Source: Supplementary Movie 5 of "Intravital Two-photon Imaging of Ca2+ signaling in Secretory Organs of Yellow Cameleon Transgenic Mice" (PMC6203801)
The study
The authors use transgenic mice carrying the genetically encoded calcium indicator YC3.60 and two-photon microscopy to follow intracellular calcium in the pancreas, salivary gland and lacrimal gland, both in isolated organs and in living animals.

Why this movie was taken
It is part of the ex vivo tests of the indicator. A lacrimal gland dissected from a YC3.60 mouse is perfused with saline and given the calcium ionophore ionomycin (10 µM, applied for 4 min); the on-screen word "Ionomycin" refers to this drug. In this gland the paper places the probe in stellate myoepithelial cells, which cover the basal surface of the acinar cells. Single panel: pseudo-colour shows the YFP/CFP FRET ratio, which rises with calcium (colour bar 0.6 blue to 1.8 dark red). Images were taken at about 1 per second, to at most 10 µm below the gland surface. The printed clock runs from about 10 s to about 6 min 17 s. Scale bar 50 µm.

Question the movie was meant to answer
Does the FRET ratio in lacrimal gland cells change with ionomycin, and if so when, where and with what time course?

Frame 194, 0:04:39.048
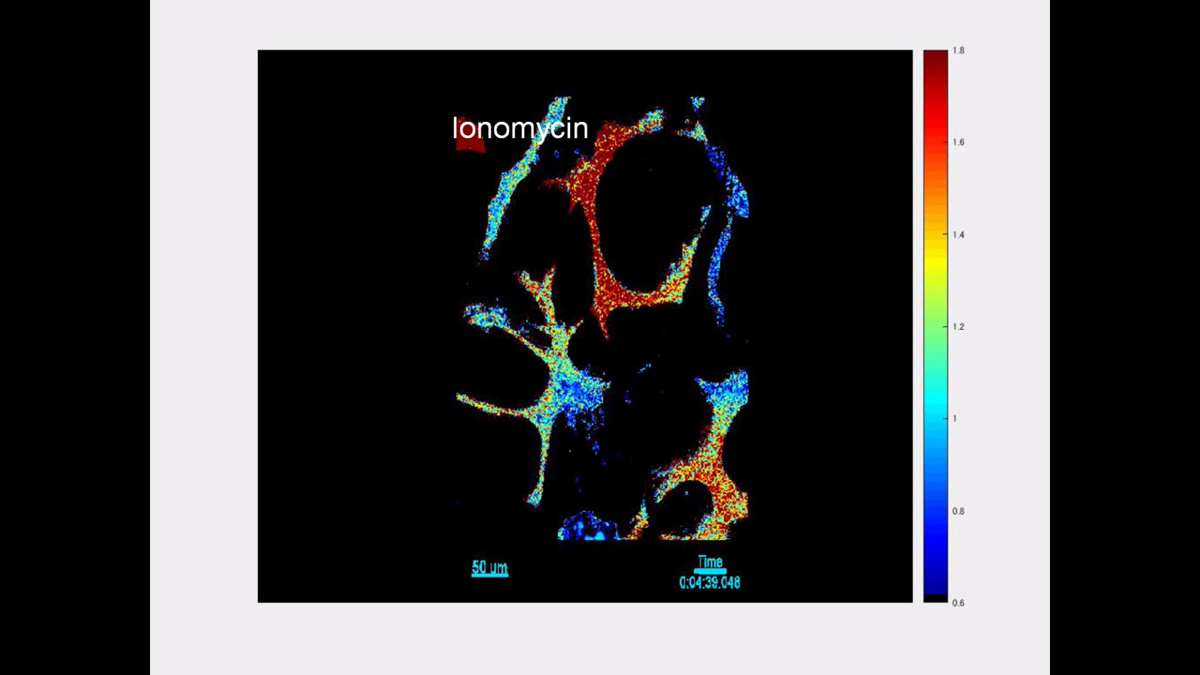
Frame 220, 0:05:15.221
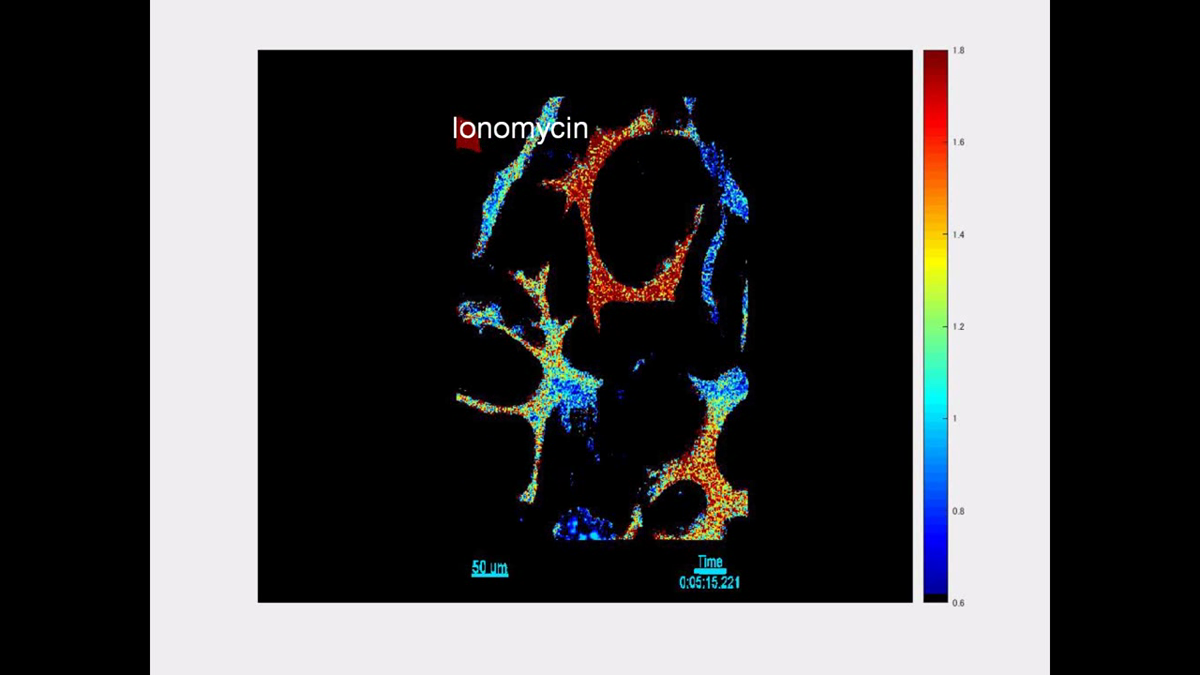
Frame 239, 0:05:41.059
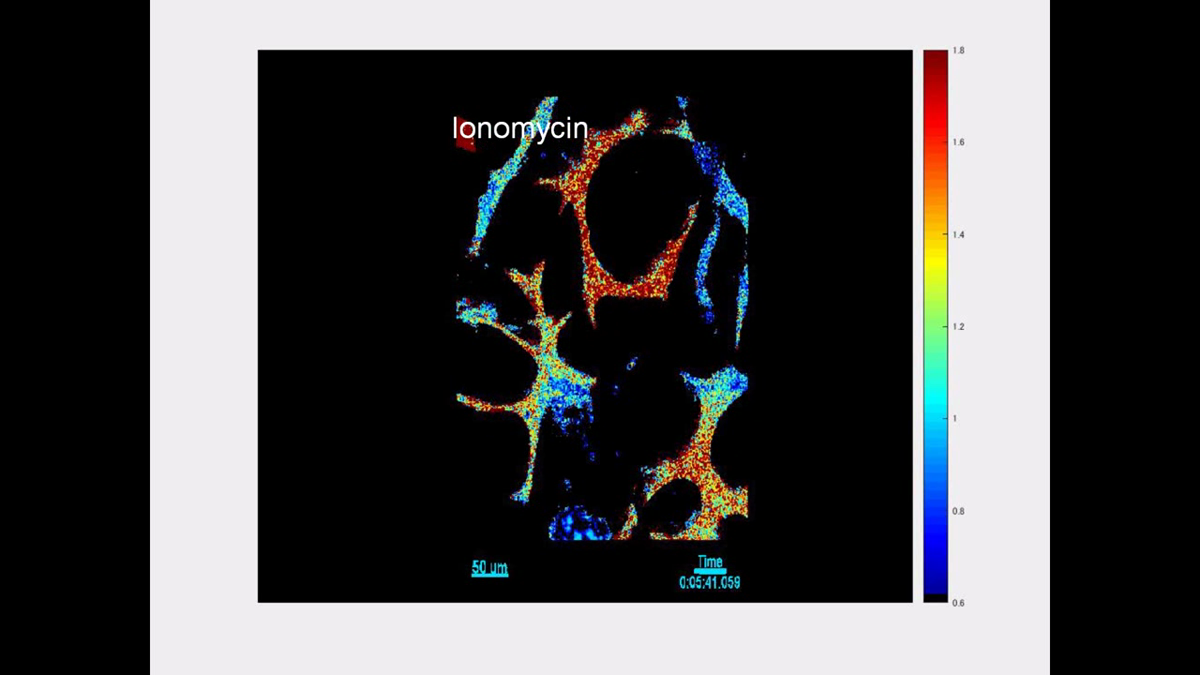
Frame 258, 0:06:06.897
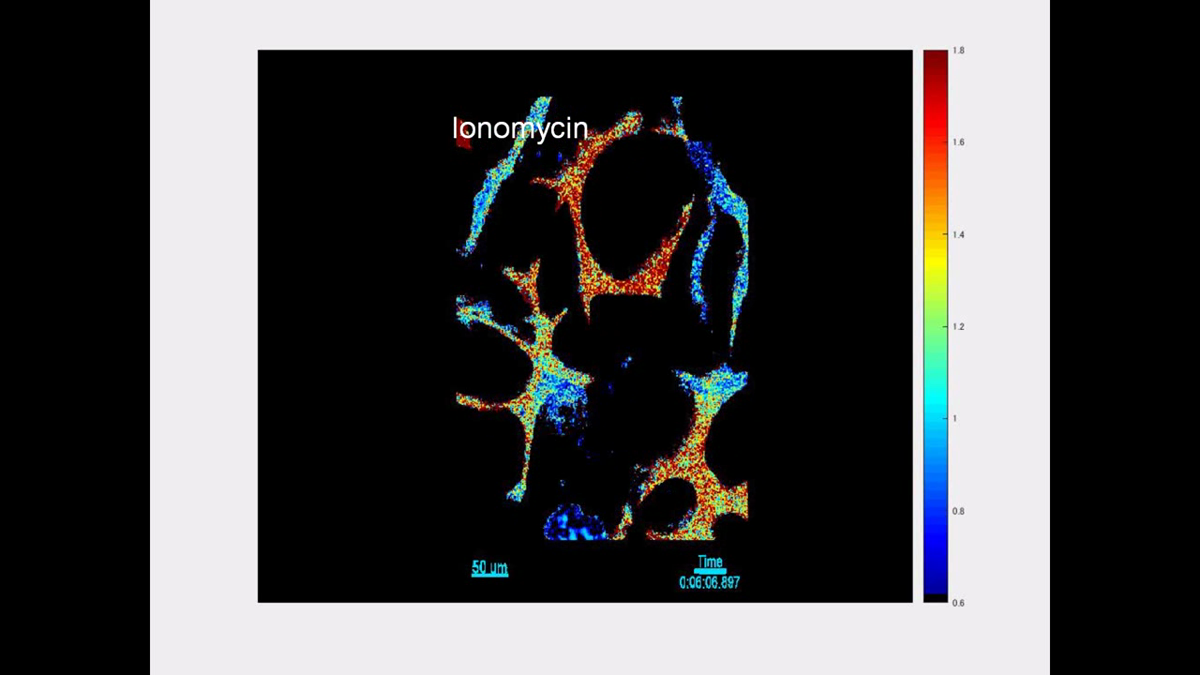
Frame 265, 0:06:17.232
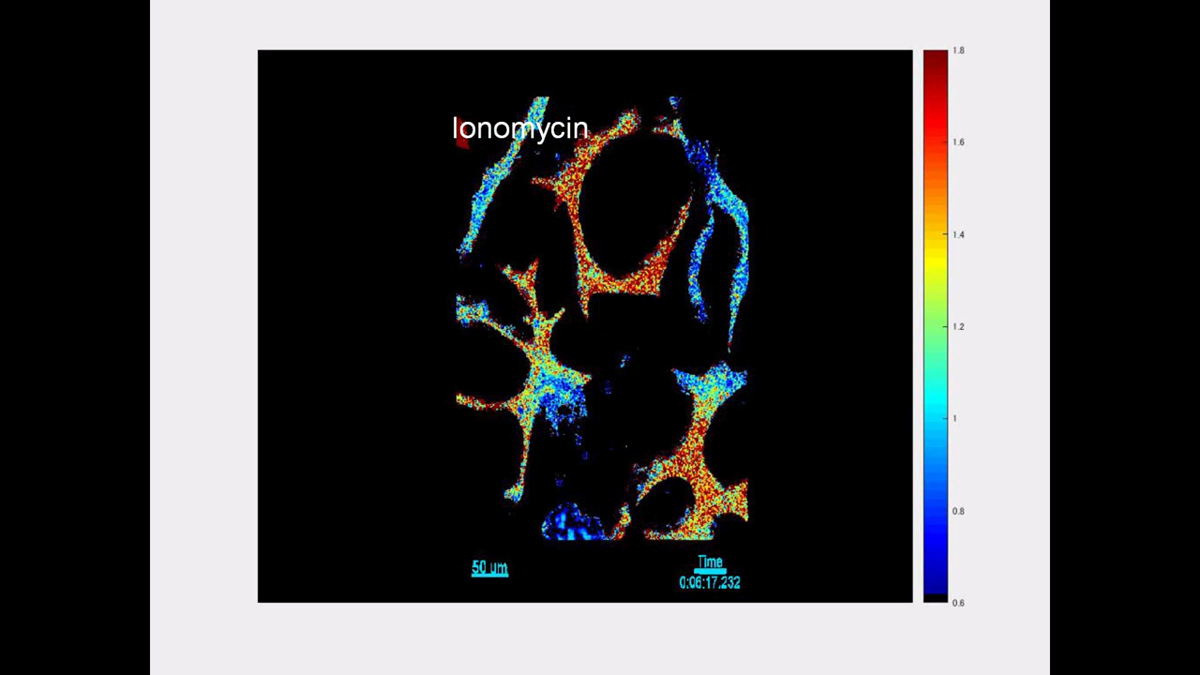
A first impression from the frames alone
Second, longer calcium rise while the ionophore label stays on. Frames: the upper cell nears the top of the scale by 2:45, falls to about 1.2-1.5 by 3:52, then climbs again from about 3:57 to the scale limit by 4:28-4:39 and stays high to the end. Known: an ionophore usually gives a peak and then a plateau or steady climb, so a deep dip and second rise under continued drug needs another process. Inference: store release and clearance may come first, then store-operated or other entry, or failing extrusion; a slow endogenous oscillation on top of the leak, or uneven drug delivery, is also possible. The neighbouring centre-left cell falls in its middle during this rise, so a field-wide change in dose or optics is unlikely.

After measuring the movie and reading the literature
Calcium dips, then rises again under ionomycin
While one lacrimal gland is bathed in a calcium-raising drug, calcium in its contractile cells peaks, dips and climbs again, strongly in two of the three cells followed; the source paper already describes and plots this curve.

The tests that would settle the cause, a perfusion tracer, calcium-free saline, store depletion, channel block and per-cell channel traces, cannot be run on this movie. What follows is about the shape of the response in one gland.

Ionomycin lets calcium across membranes, so a bathed cell might be expected to fill and stay full. The reader saw one lacrimal myoepithelial cell peak, partly empty and fill again. The pixels agree: its body goes from 1.05 to 1.78 at 165 s, to 1.45 at 222 s, and back to 1.77 by 288 s. All four regions of that cell dip by 6-16 and recover by 6-17 baseline SD. There are only 73 distinct images, and both peaks press against the display limit, so their heights cannot be compared.

The dip occurs in 3 of 3 large cells; a strong second rise occurs in 2 of 3. The lower-right cell regains 74% of its dip; the centre-left regains 23-41% outside its fork and 60% in it. Three weaker regions show no clear dip and recovery. The upper cell ends in a slow sag, not a steady high.

An optical cause is unlikely but not fully closed. In the paper's Fig 4E, YFP rises as CFP falls at the first peak; at the second YFP rises while CFP is nearly flat. The figure does not identify the cell averaged. Lit area follows ratio in the upper cell, a warning, but opposes it in the lower-right cell, which still dips and recovers.

I first thought the second rise might spread from body to arm. The arm lags by 16-17 s in the first rise and 45-48 s in the second, but it also falls first, so a lower level throughout explains the order without a wave. Release, clearance and later entry is plausible; fluctuating delivery is a serious rival, since upper body leads upper arm and lower-right cell in both rises, although the centre-left cell speaks against it.

The other ionomycin movies are of different glands and show no clear second rise in coarse averages, which is weak evidence.

Novelty is plain. The paper says the ratio 'transiently increased to a higher level, then dipped and returned to a sustained plateau', and its plotted peak, trough and second peak near 175, 233 and 290 s match the movie. Only the spread between three cells is unprinted, and its cause is untested. The finding is real and already reported.

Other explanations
(1) Uneven or fluctuating drug delivery (perfused chamber, peristaltic pump 0.8 mL/min). FOR: all three large cells begin to fall within about 20 s of each other; upper body precedes upper arm and lower-right cell in both rises (144 vs 155-157 s; 240 vs 265-275 s). AGAINST: the centre-left cell, whose fork responded earliest (about 120 s), recovers least; ionomycin partitions into membranes and is not expected to wash out quickly (general knowledge). Untested without a tracer. About 0.3.
(2) Slow endogenous oscillation on the leak. FOR: cell-to-cell size. AGAINST: a single cycle; dips close in time across cells. About 0.15.
(3) Focus, drift or contraction. FOR: lateral drift, new strips entering at right, area tracking ratio in the upper cell, second-peak CFP nearly flat. AGAINST: opposed channels at peak 1; area and ratio anticorrelate in the lower-right cell, yet the shape persists. About 0.05-0.1 as main cause.
(4) Drug removal. Four minutes from the label (about 109 s) ends near 350 s, after dip and second rise; it cannot cause either but could add to the late sag.

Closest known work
PMC6203801 (source, opened): same gland, drug, field and peak-dip-second-rise curve with both channels. Left as new: only the spread between three cells.
PMC8458779 (opened by keyword search): rat lacrimal myoepithelial cultures, muscarinic and purinergic responses; no ionomycin passage found.
PMC8626846 (opened by keyword search): oxytocin and Ca2+ in lacrimal myoepithelial cells; no match for ionomycin, plateau, oscillation or biphasic.
PMC10657463 (not opened; search abstract only): human sweat-gland myoepithelial contraction through gap junctions; different gland and stimulus.

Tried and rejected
Repeated frames: file-rate effect, removed. Drift: tracked per cell; shape persists. Mask size: densest-500-pixel test keeps dip and rise in the upper and lower-right cells; in the centre-left cell it blends in the blue blob and shows no recovery. Saturation: prevents ranking of peaks, not detection of the dip. Body-to-arm wave: rejected as established, because the arm falls first and rises last. Wash-out as cause: wrong timing. Recovery window: the centre-left value depends on it (22-37% vs 23-41% outside the fork). Searches for ionophore biphasic or oscillating responses gave no direct match beyond the source.

